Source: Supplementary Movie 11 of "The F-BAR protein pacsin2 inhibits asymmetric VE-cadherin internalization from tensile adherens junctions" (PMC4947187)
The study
The authors use cultured monolayers of primary human umbilical vein endothelial cells (HUVECs) to study pacsin2, an F-BAR protein that binds curved membranes and was already linked to actin and endocytosis, at VE-cadherin-based cell-cell junctions. They focus on focal adherens junctions: interrupted junction fragments oriented perpendicular to the cell border and connected to pulling actin bundles.

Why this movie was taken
To follow pacsin2 and a junction marker together in living cells. No drug or knockdown is mentioned for this movie. Cells express pacsin2-GFP and α-catenin-mCherry (α-catenin is part of the VE-cadherin complex and marks adherens junctions). Three panels: left, pacsin2-GFP in grey; middle, α-catenin-mCherry in grey; right, merge with pacsin2 green and α-catenin red. Arrows in the merge were added by the authors: filled arrows mark pacsin2; open arrows mark places where they follow the α-catenin signal. Widefield time-lapse, 63x oil objective, one frame every 30 s; printed clock (min:s) runs from 00:00 to 32:30. No scale bar is visible.

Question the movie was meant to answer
How do the pacsin2 and α-catenin signals at focal adherens junctions behave over time, and is there any relation between them?

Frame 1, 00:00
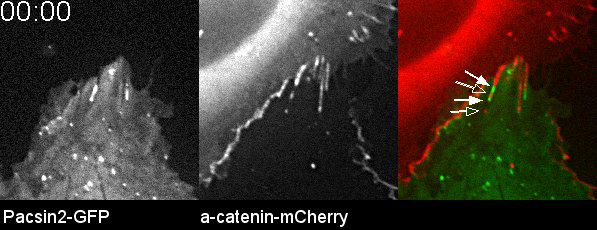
Two HUVECs meet here through adherens junctions: VE-cadherin binds VE-cadherin across the border, and on each side α-catenin couples the complex to actin. Where actin bundles pull end-on, junctions become focal, drawn into fragments along the line of force. Such pulling can bend the membrane, and pacsin2, through its F-BAR domain, could recognise those curved sites. The movie asks whether pacsin2 and α-catenin at these fragments change together, in turn or independently.

Expression is mosaic. The tapering cell carries most of the pacsin2-GFP, while the neighbour shows the strong cytoplasmic α-catenin-mCherry, so the two signals probably report largely on opposite sides of the same contact.

The junction is already under what looks like directional pull at the taper's tip, where α-catenin forms several parallel fingers running back into the pacsin2 cell's territory; the flanks hold a more continuous, jagged border. Pacsin2 is enriched as short bars on some fingers. On the arrowed one, the bar fills an α-catenin-poor gap inside the strong outer segment and overlaps a small α-catenin piece at its inner end; a detached α-catenin spot lies deeper in the cell. Other pacsin2 puncta in the cell body may be vesicles or membrane invaginations. A single frame cannot show which protein arrives first, and actin is not labelled, so tension is inferred from shape.

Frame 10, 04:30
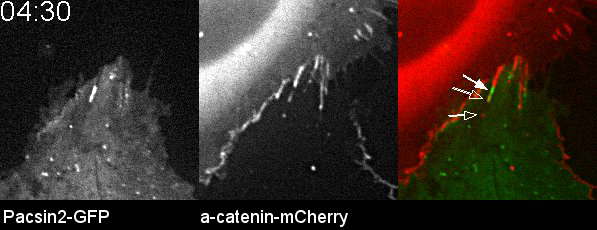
Pacsin2 turns over locally within minutes, while the α-catenin fingers keep their overall layout. This fits pacsin2 acting as an exchangeable membrane coat on a longer-lived adhesion. On the arrowed finger, the pacsin2 bar persists and gains on the dimming cytoplasm around it; the small knob at its inner end pinches apart from it by 02:00 and is no longer distinct by 03:00, when the bar again looks continuous. The relation to α-catenin holds steady: the bar's outer part still fills the α-catenin-poor gap, its inner part still overlaps the small inner piece, and neither α-catenin edge advances into the gap.

On the finger pair nearer the opposite flank, pacsin2 fades to weak spots although α-catenin remains. GFP dims across the cell, probably partly from bleaching, but the neighbouring bar stays bright, so pacsin2 has probably left this site. Pacsin2 also briefly lines the long flank, then weakens there. α-catenin alone therefore does not hold pacsin2; local membrane curvature might. The α-catenin spot beyond the arrowed finger drifts slightly inward, whether by pulling or transport is unclear.

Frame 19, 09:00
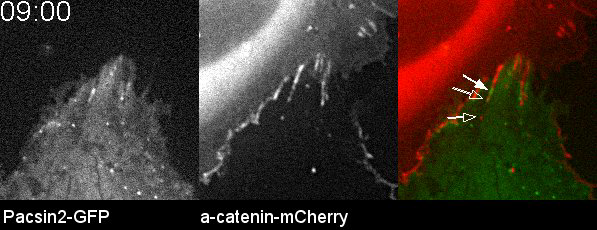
Pacsin2 is now leaving the arrowed finger while α-catenin moves into the stretch it had occupied. The pacsin2 bar, the brightest structure at 04:30, narrows and dims from about 06:00 but is still a distinct short bar at 09:00; it fades even relative to cytoplasm and several persistent puncta, so bleaching alone does not explain it. Over the same minutes α-catenin in the former gap more than doubles, and a thin, beaded line now joins the outer segment to the inner piece. This hints at a reciprocal relation at this site: as the pacsin2 coat disperses, perhaps because the membrane flattens, cadherin-catenin complexes may spread in from the outer segment or recluster. The α-catenin rise starts near 05:00, before most of the coat has gone, so coat loss need not be its trigger; one finger cannot establish cause.

Elsewhere pacsin2 is not simply lost. It lines the long flank again around 05:00, then persists as a patch there, and a spot reappears near the inner end of the opposite finger pair by 09:00. Some body puncta come and go within a minute or two, as expected of transient vesicles or invaginations, while others stay throughout. The detached α-catenin spot creeps slightly further inward.

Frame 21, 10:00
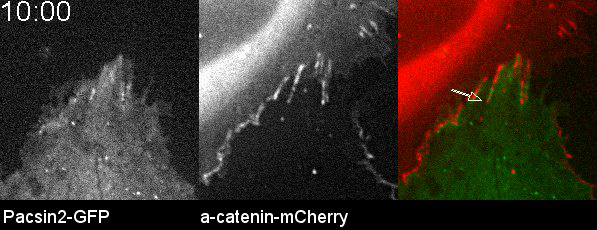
The arrowed finger continues to lose its pacsin2 coat, and α-catenin continues to gain in the same stretch. The bar weakens by 09:30 and is shorter and dimmer at 10:00, receding mostly from its outer edge, next to the outer α-catenin segment. There an α-catenin bead now stands out at that segment's inner end and edges inward, and α-catenin through the former gap is somewhat stronger than at 09:00. This supports α-catenin advancing where the coat withdraws, and pacsin2 being dispensable for holding the finger together over these minutes; which change drives the other remains open.

Loss is not uniform across the cell: pacsin2 remains as beads along the opposite finger pair, while the patch on the long flank becomes more diffuse. That favours local control of the coat, probably by membrane shape, over bleaching alone. The detached α-catenin spot is still there, moving only slightly inward, although its arrow has been removed, so it has not disassembled. A second free α-catenin spot, between the arrowed finger and the tip, which had hovered in place, has begun to move inward.

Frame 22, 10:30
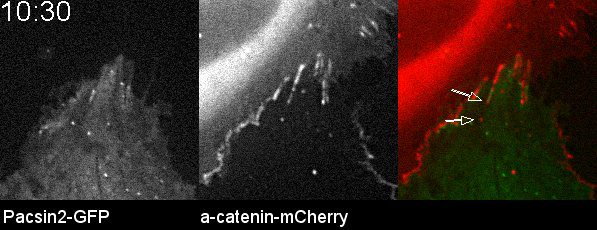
The arrowed finger stops losing pacsin2 in this interval: a short bar of coat persists at its inner segment, at least as distinct against the cytoplasm as at 10:00. α-catenin holds the same thin, beaded line there. Dispersal is therefore slow or stepwise, and a small pool of pacsin2 can share a segment with the adhesion.

Coat elsewhere rearranges faster. On the opposite finger pair the previous beads fade while a compact spot stands out nearer the tip, through either new assembly or movement, which one 30 s step cannot separate; the α-catenin fingers there barely change. A bright pacsin2 punctum also appears in the cell body, probably a vesicle or invagination, with no matching α-catenin.

The detached α-catenin spot, arrowed again, moves very little and carries no detectable pacsin2, so pacsin2 is not visibly carrying it. Overall, the coat exchanges on a steadier junction, and this single step shows no clear reciprocal α-catenin change.

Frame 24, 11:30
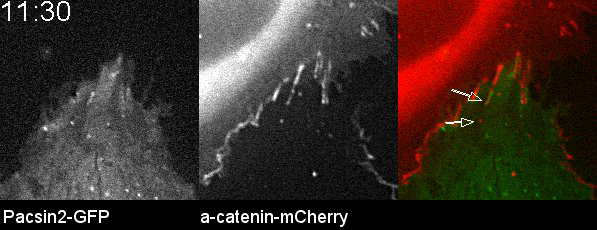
The arrowed finger keeps its residual pacsin2 coat, so its dispersal is still incomplete. The bar looks faint at 11:00, but is distinct again at 11:30, brightest at its outer end. Pacsin2 detail near the cell edge softens at 11:00 while puncta in the cell body stay sharp, so a slight change in height of the thin edge may explain that dip better than a cycle of release and rebinding. The bright part of the remnant now sits slightly deeper than at 10:30, just inside an α-catenin bead that has also shifted inward along the line, as if both were carried the same way.

On the long flank, pacsin2 concentrates into a compact spot at the outer end of its diffuse patch by 11:30, perhaps where membrane is newly curving or budding, with no matching α-catenin rise. On the opposite finger pair, the spot near the tip is gone and a small one lies at the inner end; whether it moved or re-formed is unresolved. Two body puncta persist throughout. The detached α-catenin spot creeps inward, still without detectable pacsin2.

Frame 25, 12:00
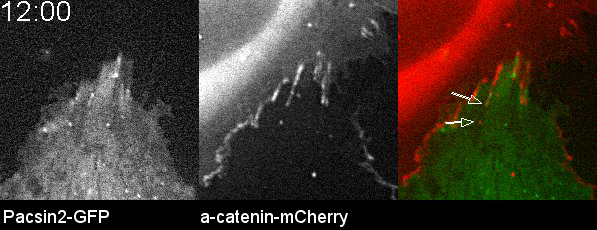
The arrowed finger's pacsin2 remnant is being carried inward with the α-catenin around it. The short bar of 11:30 is now a compact bright spot with only a faint tail along the inner segment, and that spot lies deeper than the bar's outer end did. The α-catenin bead just outside it, the inner end of the α-catenin line and the detached spot all step inward in the same 30 s, while a pacsin2 punctum in the cell body holds its place, so field drift does not explain the movement. A shared inward pull, probably from actin, is the simplest reading, though actin is unlabelled. Curved membrane may now be confined to a small pit or bud between α-catenin pieces.

At the taper's tip, pacsin2 brightens into a distinct inner spot and a thin streak toward the apex, just inside the outermost α-catenin piece. Gain at one site and loss at another in the same frame argue against a uniform focus or brightness change. On the opposite finger pair, the small inner-end spot fades, but outer pacsin2 beads remain.

The long-flank spot and two body puncta persist nearly in place, while other body puncta vanish, so the puncta differ in lifetime. The detached α-catenin spot still has no detectable pacsin2.

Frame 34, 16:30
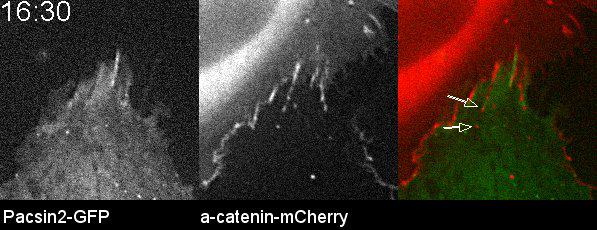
The arrowed finger sheds α-catenin inward as its pacsin2 disappears. The remnant moves inward with the α-catenin and is lost by about 14:00, leaving diffuse signal by 16:30. The α-catenin line breaks into beads that step inward, fastest until about 14:00, together with the detached spot and the second free spot. α-catenin in the former gap stays well above its early level, so α-catenin does replace the coat here, but as moving beads rather than a consolidated adhesion.

At the taper's tip the opposite happens. Pacsin2 extends from the apex streak into a bar by 13:30, with a separate inner spot that becomes a cluster by 15:00, and the two join into one long bar by 16:30. Meanwhile the α-catenin there separates: the apex piece moves outward, the inner segment inward, and α-catenin along the outer half of the bar falls by more than half, while the bar's inner end overlaps the retreating segment. Membrane there has probably been stretched and curved between the two pieces.

The detached α-catenin spot gains a pacsin2 punctum, clear at 15:00–15:30 and nearly gone by 16:00, while the spot survives. If not chance overlap, this could be transient coating of an internalised junction fragment. The long-flank patch peaks near 13:30–14:00 and then fades, and pacsin2 gathers at the inner end of the opposite pair before softening.

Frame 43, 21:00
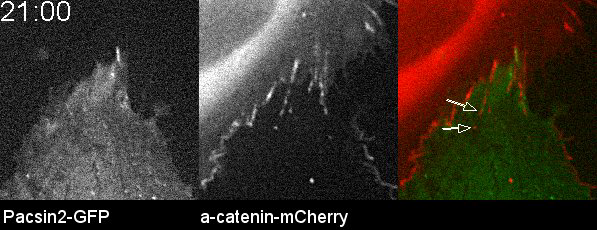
The coat at the taper's tip now disassembles from the inside outward, and here α-catenin does not visibly refill the stretch it leaves. The pacsin2 bar is still long at 17:00, thins by 18:00–19:00, then breaks into segments, leaving by 21:00 a short bright piece at the outer end and a bead farther in. Because that outer piece stays bright, bleaching alone cannot explain the loss; curved membrane has probably become confined to the tip as pull or membrane shape changed.

Along the line of the bar, α-catenin remains low in the outer part, while the inner α-catenin segment persists, increasingly free of pacsin2, and is drawn further inward. A thin α-catenin line on the neighbouring finger becomes longer and clearer. Coat loss is thus not always followed by α-catenin gain, unlike on the arrowed finger.

The arrowed finger keeps its α-catenin as a row of beads, without rebuilding a clear coat. The beads and the second free spot continue inward, more slowly than before, and the detached spot barely moves, so whatever draws them in has weakened. Small pacsin2 beads return on the inner end of the opposite pair.

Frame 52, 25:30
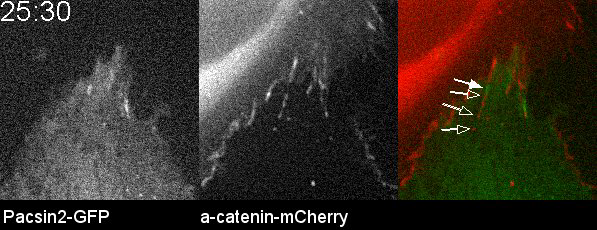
The arrowed finger recoats in a gap that opens first in α-catenin. The last α-catenin bead behind the outer segment moves on inward and is not replaced, so α-catenin in this stretch fades through 21:00–22:30; a faint pacsin2 spot is visible from about 22:00, is clear at 23:00 and becomes a short bar by 25:00, still visible though softer at 25:30. The coat therefore need not displace α-catenin. It assembles just outside the departing bead, at that bead's trailing side, where pull may be stretching and curving the membrane. In other endothelial cells PACSIN2 likewise gathers at the trailing ends of such junctions (PMC8110786).

The taper's tip finishes uncoating: its outer piece is strong to 23:00, shortens by 24:30 and is only faint at 25:30. There the inner α-catenin segment, stripped of pacsin2 earlier, separates from the tip by about 23:00 as an isolated rod. Over the same minutes pacsin2 beads at the inner end of the opposite pair grow into an elongated bar by 24:00–25:30. That bar fills a stretch thin in α-catenin but also overlaps the bright α-catenin spot at the finger's end, so strict exclusion does not hold. Gain at two sites during loss at a third supports local assembly, although shuttling between them cannot be excluded.

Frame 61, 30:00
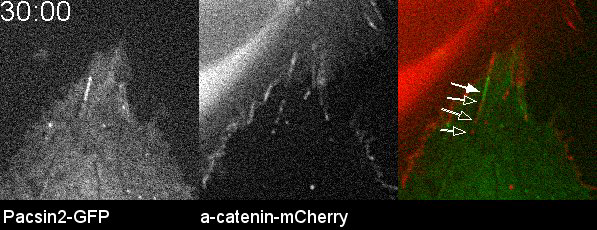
The arrowed finger rebuilds a full pacsin2 coat, growing along the adhesion's axis in both directions. The short stretch of coat at 26:00 is a narrow bar by 27:00 and bright by 28:00; by 30:00 it is about two and a half times its 25:30 length, having extended outward toward the outer α-catenin segment and inward behind the beads, with a faint tail running farther inward. Curved membrane has probably been drawn into a straight ridge or tubule, perhaps under continued pull.

The coat fills the α-catenin-poor gap between the outer segment and the inner line, which is more beaded by 30:00, much as the bar at the start filled a gap between α-catenin pieces. As the coat's inner end advances, the stretch it enters has been largely cleared of α-catenin, because the nearest bead has moved on. α-catenin was sparse in the gap first, so this does not show that pacsin2 displaces it. The inner beads, the detached spot and the rod separated from the tip shift slightly inward, consistent with inward pulling or transport.

Meanwhile the opposite pair's pacsin2 bar breaks into beads and weakens, while a long-flank patch condenses into a spot. Brightening during loss elsewhere again indicates local recruitment.

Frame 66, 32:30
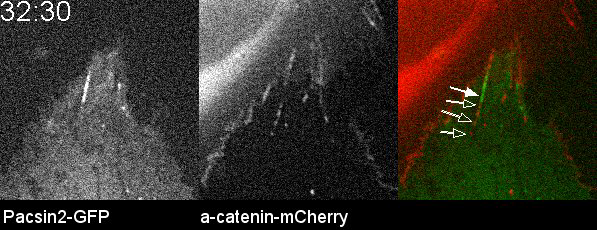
The arrowed finger keeps its long pacsin2 coat and extends it a little at both ends. The bright part reaches slightly deeper by 31:00–32:30, while a thinner part spreads outward beside and over the outer α-catenin segment. The inner α-catenin line and detached spot shift slightly inward too, staying ahead of the coat. Inward pull, probably by actin bundles, could stretch the adhesion and draw out the curved membrane that pacsin2 coats, though neither actin nor curvature is visible.

The inner junction has thus kept successive segments, coat outside and α-catenin beads inside, but overlap at the outer end again rules out strict exclusion. The outer α-catenin segment is thinner than at the start, more than the dimming of the neighbour's cytoplasm would suggest, yet it persists, so the coat has not dismantled the adhesion.

Elsewhere, the long-flank spot fades by 31:00, while a compact pacsin2 spot forms on the opposite pair and persists; the isolated α-catenin rod near the tip stays free of a clear coat. Across the movie, the coat disperses and returns on longer-lived adhesions whose α-catenin pieces are being drawn inward; proximity to α-catenin is clear, but a causal order is not.

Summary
Two HUVECs are joined by adherens junctions that are drawn, near the taper's tip, into fingers like those of junctions under directional pull. Pacsin2 coats parts of these fingers in repeated, local episodes lasting many minutes, while the α-catenin-marked adhesions last longer but are themselves pulled apart into pieces that travel inward. On the arrowed finger, a pacsin2 bar fills an α-catenin-poor gap until about 05:00, weakens by 09:00–10:00, moves inward as a small remnant around 12:00 and is gone as a clear coat from about 14:00. Meanwhile α-catenin enters the gap and breaks into beads that move inward, fastest around 10:00–14:00. The coat returns from 22:00–23:00, just outside the last bead, is bright by 28:00 and lengthens at both ends to 32:30. At the tip, pacsin2 forms a long bar between separating α-catenin pieces from 12:00 to 16:30, then disperses from its inner end, leaving an outer piece at 21:00 and little by 25:30; the uncoated inner α-catenin segment breaks off as a rod by about 23:00. Pacsin2 probably follows changing membrane curvature, perhaps set by actin pull, but neither was imaged.

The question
The movie shows a reciprocal relation at one finger and part of it at others. In the middle of the arrowed finger, pacsin2 is high while α-catenin is low (until about 05:00), α-catenin more than doubles as pacsin2 leaves (05:00–10:00), and α-catenin falls again before and during recoating (20:00–27:00). The tip agrees in one direction: α-catenin drops in the stretch that pacsin2 coats (12:00–16:30), but does not return when the coat leaves. On the opposite pair, the bar of 24:00–25:30 fills a thin stretch of α-catenin yet covers the bright spot at its end. The relation is therefore not strict. α-catenin changes begin before pacsin2 has gone and before it returns, which argues against pacsin2 simply displacing α-catenin; cause remains unresolved.

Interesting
First, pacsin2 assembles behind departing α-catenin. At the recoating and at the tip, the bar forms on the outer, trailing side of α-catenin moving inward. In other endothelial cells PACSIN2 gathers mostly at the trailing ends of such junctions, on the follower cell's side (PMC13404086). Confidence is moderate; a membrane marker with faster imaging could test whether curvature comes first.

Second, α-catenin pieces keep moving inward after coat loss. The detached spot travels about one and a half lengths of the 04:30 bar, and another free spot, quiet until about 08:00, travels about twice as far, while a pacsin2 punctum in the same cell hardly moves. Several pieces speed up together around 10:00–14:00, suggesting a shared pull. Beads separate on the arrowed finger, and a rod at the tip, after the coat has left. Elsewhere PACSIN2 depletion increases internalised VE-cadherin (PMC8110786), so the coat might protect the adhesion, but this movie has no knockdown. Internalisation is a guess; surface VE-cadherin labelling and myosin inhibition could separate uptake from pulling.

Third, α-catenin lies within the pacsin2 cell's territory, although most mCherry is in its neighbour. Electron microscopy of similar junctions shows membrane of the leader cell enwrapped by the follower (PMC13404086), so the fingers are probably the neighbour's membrane. The free spots could be engulfed fragments or the pacsin2 cell's own α-catenin. Mixing singly labelled cells would distinguish these.

